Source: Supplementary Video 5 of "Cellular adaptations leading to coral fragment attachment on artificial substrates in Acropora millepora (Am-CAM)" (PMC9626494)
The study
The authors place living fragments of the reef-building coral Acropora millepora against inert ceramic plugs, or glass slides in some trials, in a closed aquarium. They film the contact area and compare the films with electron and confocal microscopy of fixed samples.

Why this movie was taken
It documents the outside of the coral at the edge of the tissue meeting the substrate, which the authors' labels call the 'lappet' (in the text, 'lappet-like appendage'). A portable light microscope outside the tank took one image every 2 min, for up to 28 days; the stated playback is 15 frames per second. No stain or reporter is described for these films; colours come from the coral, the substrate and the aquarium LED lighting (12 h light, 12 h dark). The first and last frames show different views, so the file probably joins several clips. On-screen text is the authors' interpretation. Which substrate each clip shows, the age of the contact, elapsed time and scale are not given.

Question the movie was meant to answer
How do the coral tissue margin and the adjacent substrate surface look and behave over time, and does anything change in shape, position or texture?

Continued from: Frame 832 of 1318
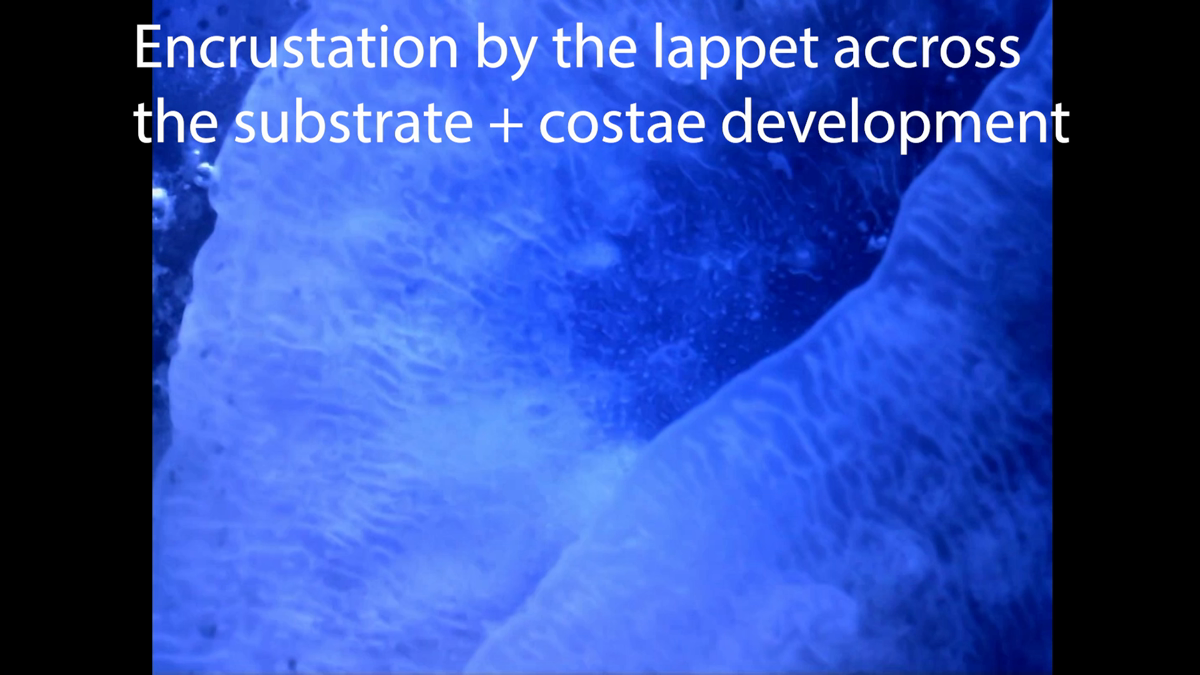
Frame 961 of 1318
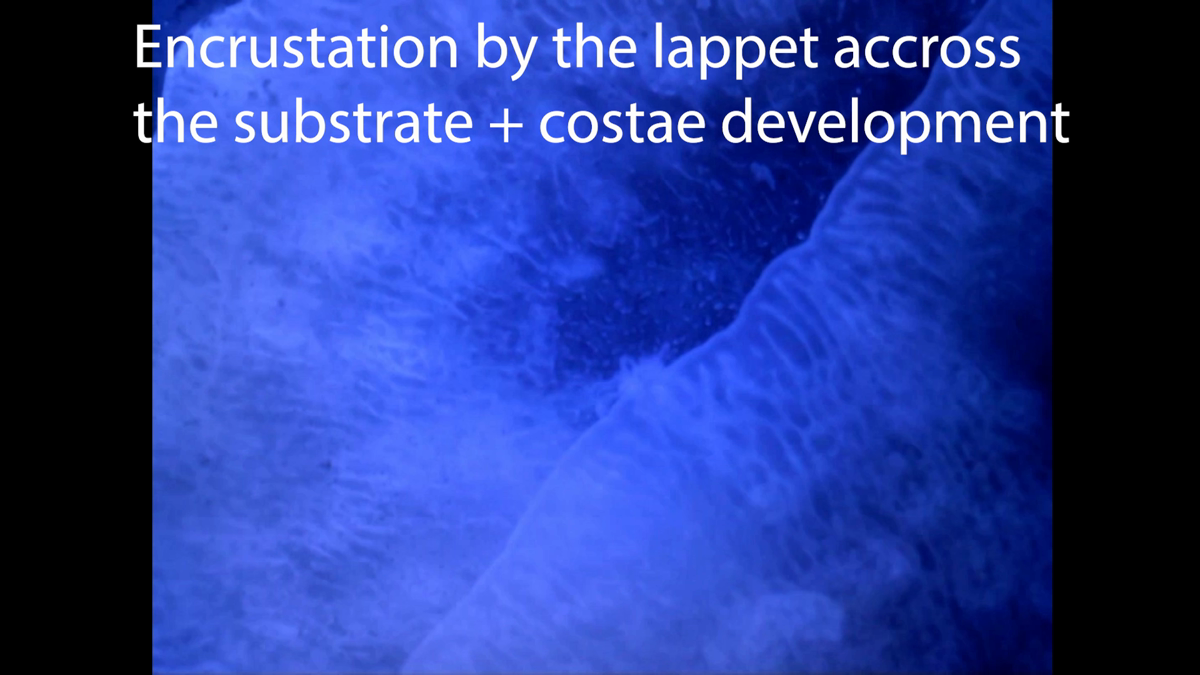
Both tissue fronts advance, and the coral repeatedly spreads filaments over the ground ahead. Early on, long pale threads loop out along the lobe's rim and across the browner surface, collapse into small tufts and vanish within a few frames. Such thin, convoluted threads are almost certainly mesenterial filaments. Later, smaller tufts appear on the upper rim and where the lobe reaches a star-like patch. In related corals these filaments stay active throughout encrustation and may help clear the surface (PMC12567118).

The lobe gains about 5 to 8% of the view's width and keeps it. Roughly two thirds comes in three steps within the blue phases, where nights were probably left out; the slower gain between them suggests that spreading also continues by day. The outer sheet gains too, although its edge leaves view partly because the view itself shifts.

The lobe's established ridges stay fixed to within about half a percent of the view's width, so they do not travel with the rim. New ridges must form behind it on ground just covered, which favours early costae anchored to the base over loose folds; mineral remains unseen.

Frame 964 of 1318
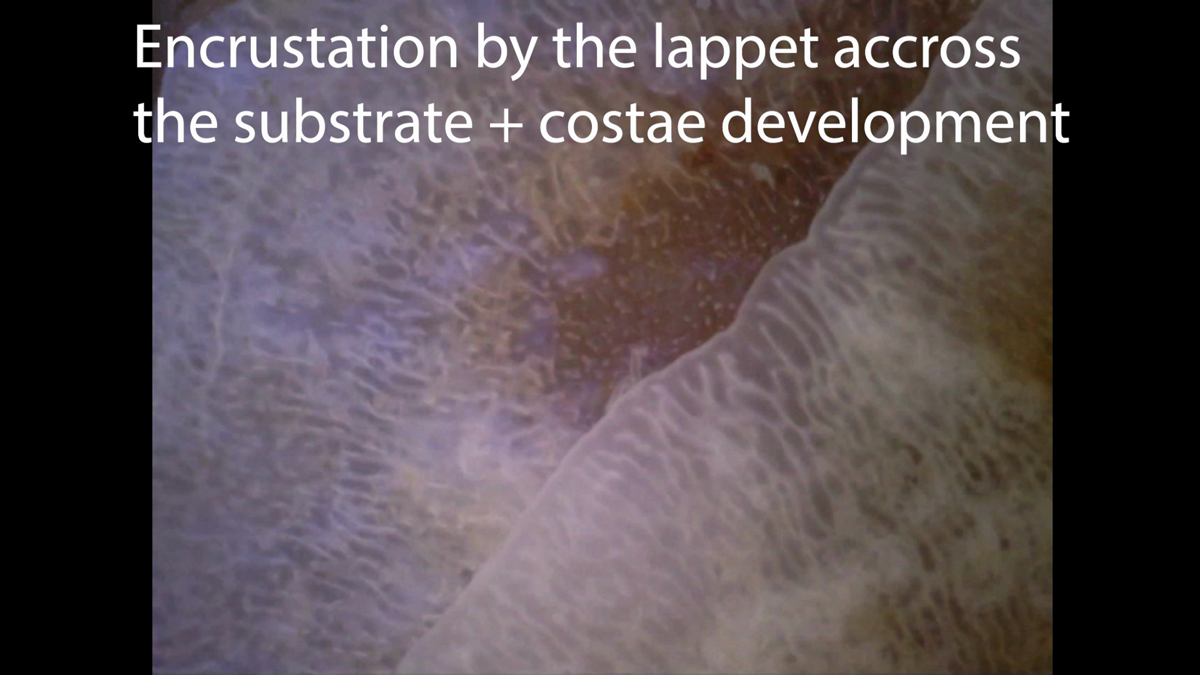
The lobe holds the ground it has won and may edge forward slightly, so the light change brings no visible retraction. The pale fringe at its contact with the sheet shrinks to a few slender projections. Quick loss fits mesenterial filaments drawing back in, like the long threads seen earlier, better than fixed skeleton; partial overgrowth or changed lighting could add to it.

Whiter light shows the lobe's organisation better. Its ridges start just behind a smooth rim, run inward, then join into a mesh around darker hollows. They match the ridges seen in blue, so their sharpness is contrast, not sudden costae growth. The mesh would suit costae linked by cross-bars under thin tissue, with fluid canals between, but folds remain possible.

The rim is pale and tissue farther back browner, probably because algae are sparse in the youngest tissue, as at other coral growing edges.

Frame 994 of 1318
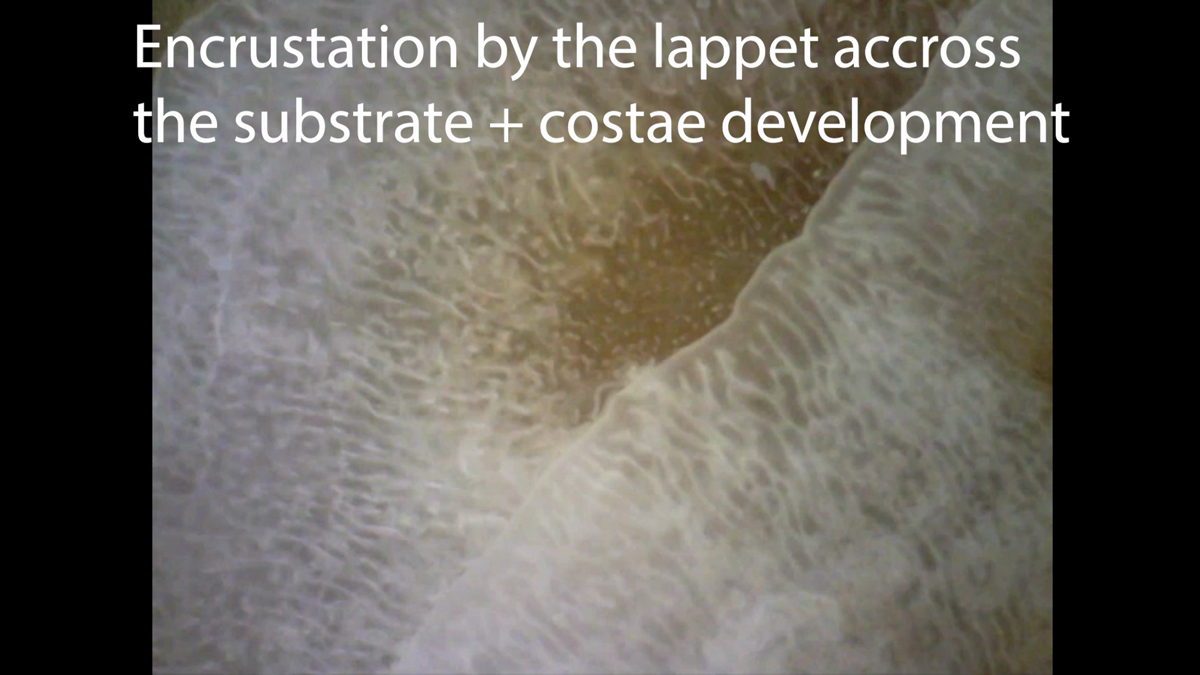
The coral works the contact point with filaments, while the lobe creeps forward only slowly. A whitish mass swells on the rim, shrinks to a tuft, then draws out into a thin looped thread, almost disappears, and returns as a larger coiled mass beside a curved, cord-like edge. The loop and the repeated extension and withdrawal identify it with little doubt as mesenterial filaments, and rule out burial by the lobe or skeleton. Their gland cells may release mucus as well.

In the close relative *Montipora*, mesenterial filaments stay active at the encrusting edge, and in corals generally they can help clear surfaces (PMC12567118). Cleaning the ground ahead is therefore plausible; digestion of a neighbour is less so, as no tissue loss is visible here.

Farther down, the border between lobe and sheet is fainter by the end. Tissue of the same colony could be fusing, but the flatter, whiter light also reduces contrast.

The ridge mesh, the rods in the browner patch and the sheet's pale seam persist in place.

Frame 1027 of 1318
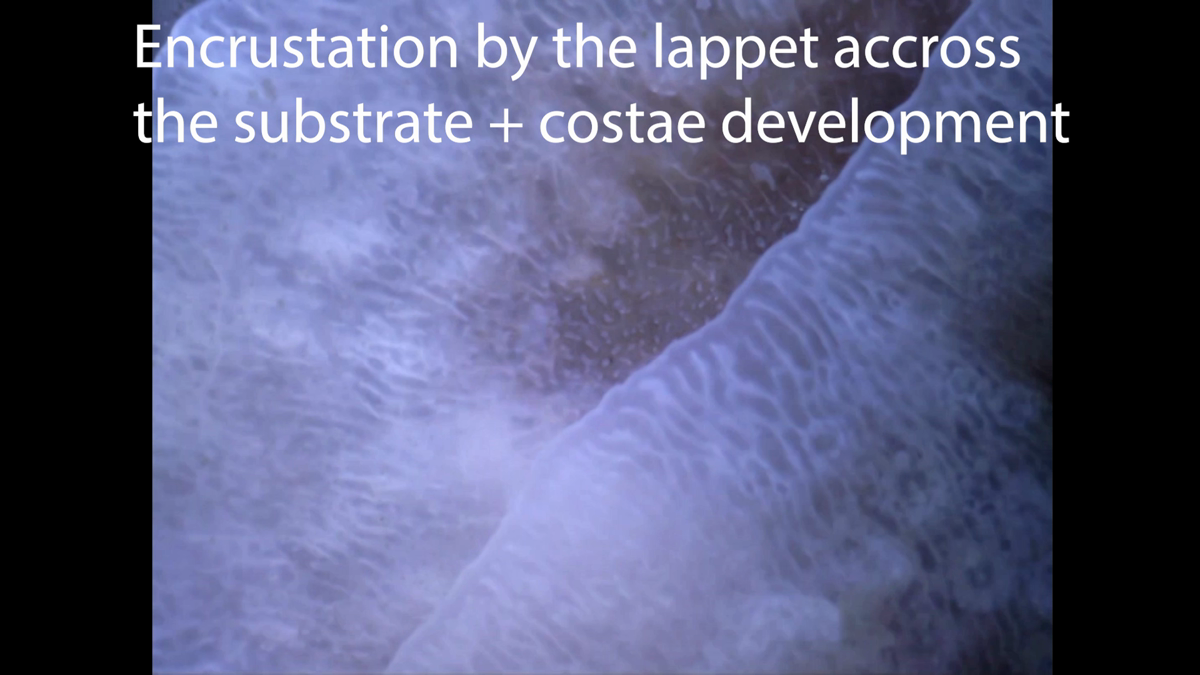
The lobe gains slight ground behind a clear, smooth border, and its filaments make one more excursion before going quiet. A low tuft on the rim extends into a curled thread reaching over the browner surface, draws back into a compact tuft, and is absent once the light turns blue; it has not returned as the light whitens. The extension and shortening happen under unchanged whiter light, so they need no light trigger, although one transition cannot exclude an effect on the final withdrawal. The lower border is distinct again, so the earlier fading was probably low contrast rather than fusion.

Within the lobe, ridges behind the rim look longer and more connected, and small rings with darker centres become clearer farther back. One was faintly visible before, but another appears within the mesh only at the end. They could be closed meshes of ridge, perhaps early skeleton, or budding polyps, though no tentacles confirm this.

Pale, hazy patches now veil the sheet's ridges. Lighting contributes, so the ridges need not have been lost.

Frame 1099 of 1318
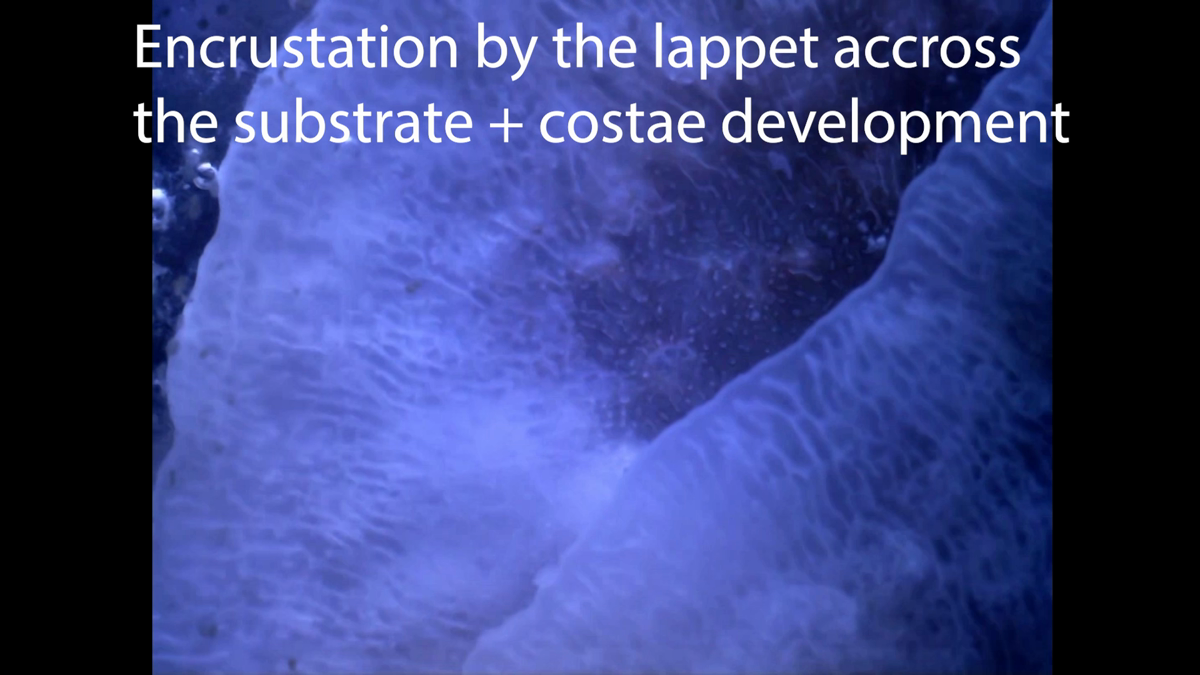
The coral sends out a last set of filaments, then the movie jumps back to the start of this clip. Before the jump a fringe emerges on the lobe's upper rim, reaches over the browner surface, shrinks and returns, and a small translucent bulge rises partway down the rim as the light dims. These sites lie away from the earlier contact point, so filaments can leave the margin at several places.

The coral did not then retreat. Both fronts abruptly sit well back, bare ground and bubbles reappear, and the images repeat the opening ones throughout, including the light changes and the brief filament at the lobe's edge. What follows is the same footage, not a second experiment.

The jump gives a useful before-and-after. The older lobe covered more ground and had a bolder, more connected ridge mesh with rings; the younger one has a broad, smooth rim and softer ridges. That fits pattern developing behind an advancing margin, perhaps as costae form, though lighting still confounds it.

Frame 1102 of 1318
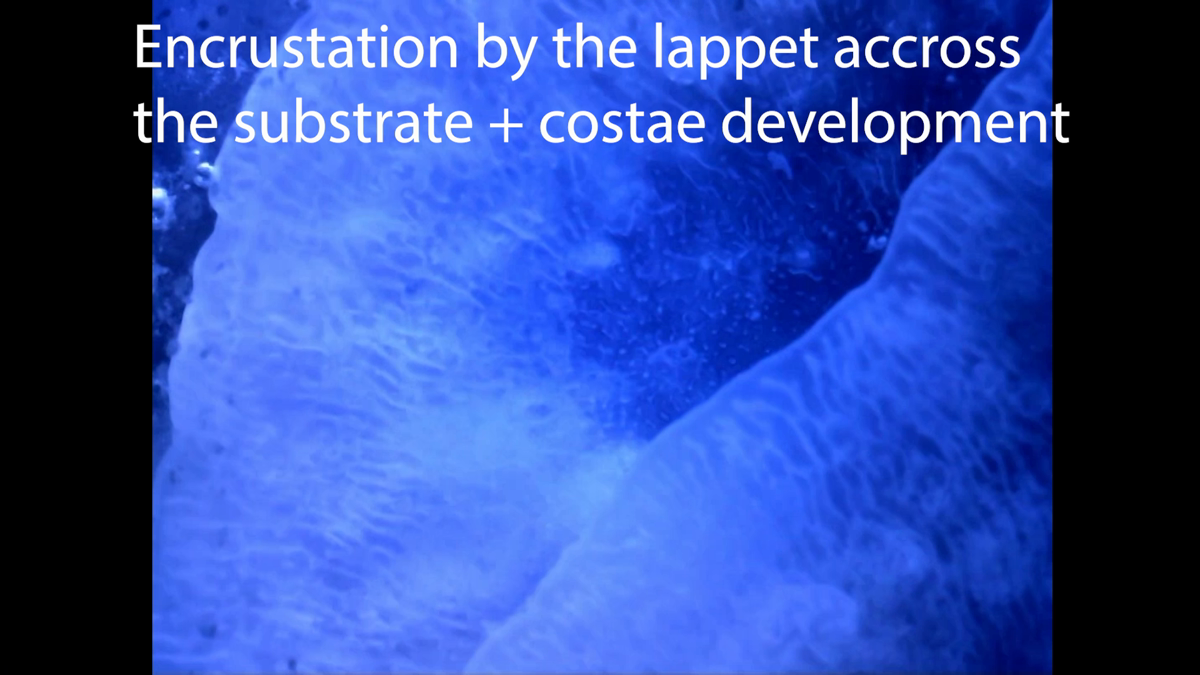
The coral tissue holds its ground as the aquarium light shifts further toward blue. The inner lobe still borders the same speckles and star-like patch, with no measurable advance, and the outer sheet also stays put with probable bubbles beside it.

The ridges, mesh hollows and dots match one by one across the light change, so the stronger contrast is not new costae. Anchored skeleton or stable folds would both behave this way.

This is the same footage as the earlier light transition, so it adds no independent evidence about the coral's response to light.

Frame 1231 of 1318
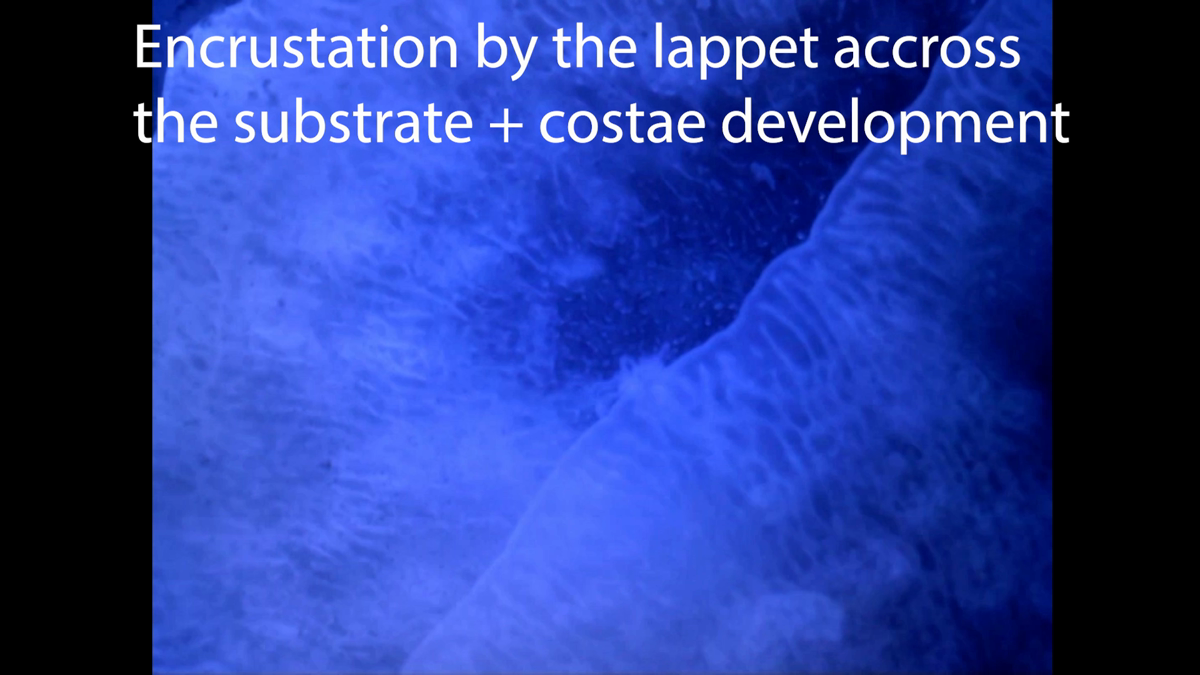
Both tissue fronts spread outward through several blue-to-whiter light rounds, but this is the earlier footage replayed, not a second advance. The lobe gains in steps within the blue phases, where nights were probably left out, with slower gain in between. The gain is kept in both lights, unlike the first lobe's pulses, which fits growth and spreading better than inflation.

Behind a persistently smooth rim, established ridges keep their positions on the ground while the rim moves ahead of them, and further ridges appear on what it has just covered. Fixed older ridges with new ones added in front suit early costae shaping thin tissue; loose folds would be expected to shift, though mineral cannot be seen.

The filaments show best early on, as long threads that loop across the browner surface and soon collapse into tufts. Tufts appear later on the upper rim and at the star-like patch. Filaments are thus deployed both before and at contact, so touching that patch is not required, and they probably explore or clear the ground ahead.

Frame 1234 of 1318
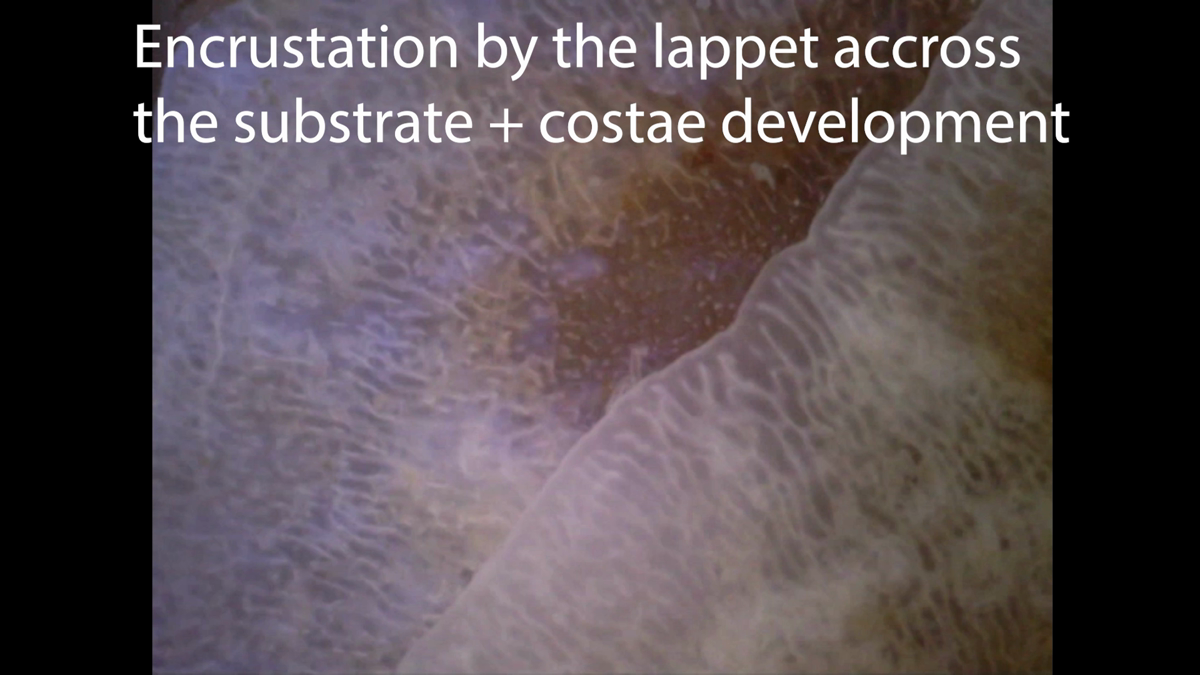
The lobe holds its new ground through the switch from blue to whiter light, while the pale fringe at its contact with the sheet shrinks to a few slender projections. This matches the same step in the first pass of the clip, so it is not an independent second withdrawal and cannot show that light triggers it.

The whiter light better exposes a gradient within the lobe. Ridges start just behind the smooth rim as long, partly free-ended lines, then join farther back around shorter, closed hollows. If tissue farther back is older, this suggests ridges first extend with the margin and are cross-linked later, as costae joined by bars might be; folds could still mimic it. The main ridges and several dark hollows were already present in blue, so their sharper look is contrast, not new skeleton. Browner tissue lies farthest from the rim, consistent with denser algae there.

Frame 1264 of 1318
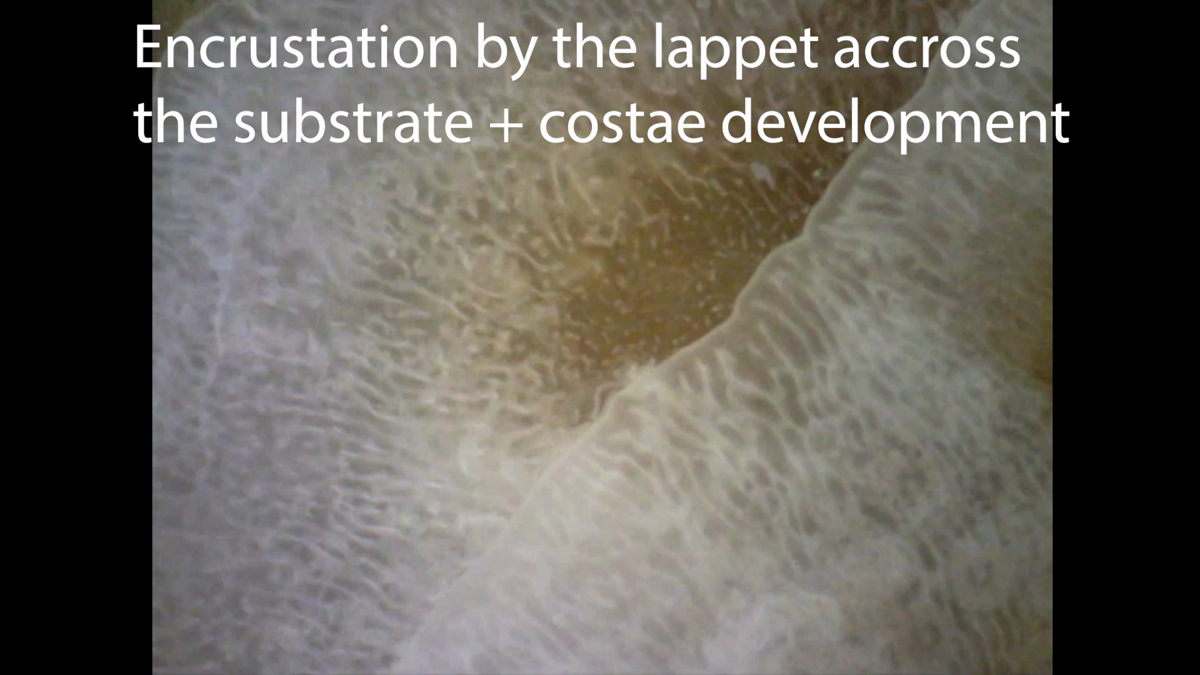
The coral's filaments go through several bouts at the contact point while the lobe advances only slightly. They swell from slender projections into a whitish mass on the rim, shrink to a tuft, thin to a single looped thread, nearly vanish, then re-emerge as a coiled mass beside a curved, cord-like edge. This replays the sequence seen in the first pass, so it confirms the order of events but not that they recur.

The order does help with cause: swelling begins before the main change to warmer light, and the disappearance and return both occur afterward, under similar light. A simple light switch therefore cannot explain the whole cycle. Local control of mesenterial filaments, perhaps by touch or chemical cues at the contact, would fit. The sheet beside them shows no visible tissue loss, so digestion remains unsupported, while cleaning of the surface is possible.

The lobe's main ridges and the sheet's seam keep their positions, as expected of anchored skeleton or stable folds. Haze over the sheet comes and goes without lasting change in the ridges.

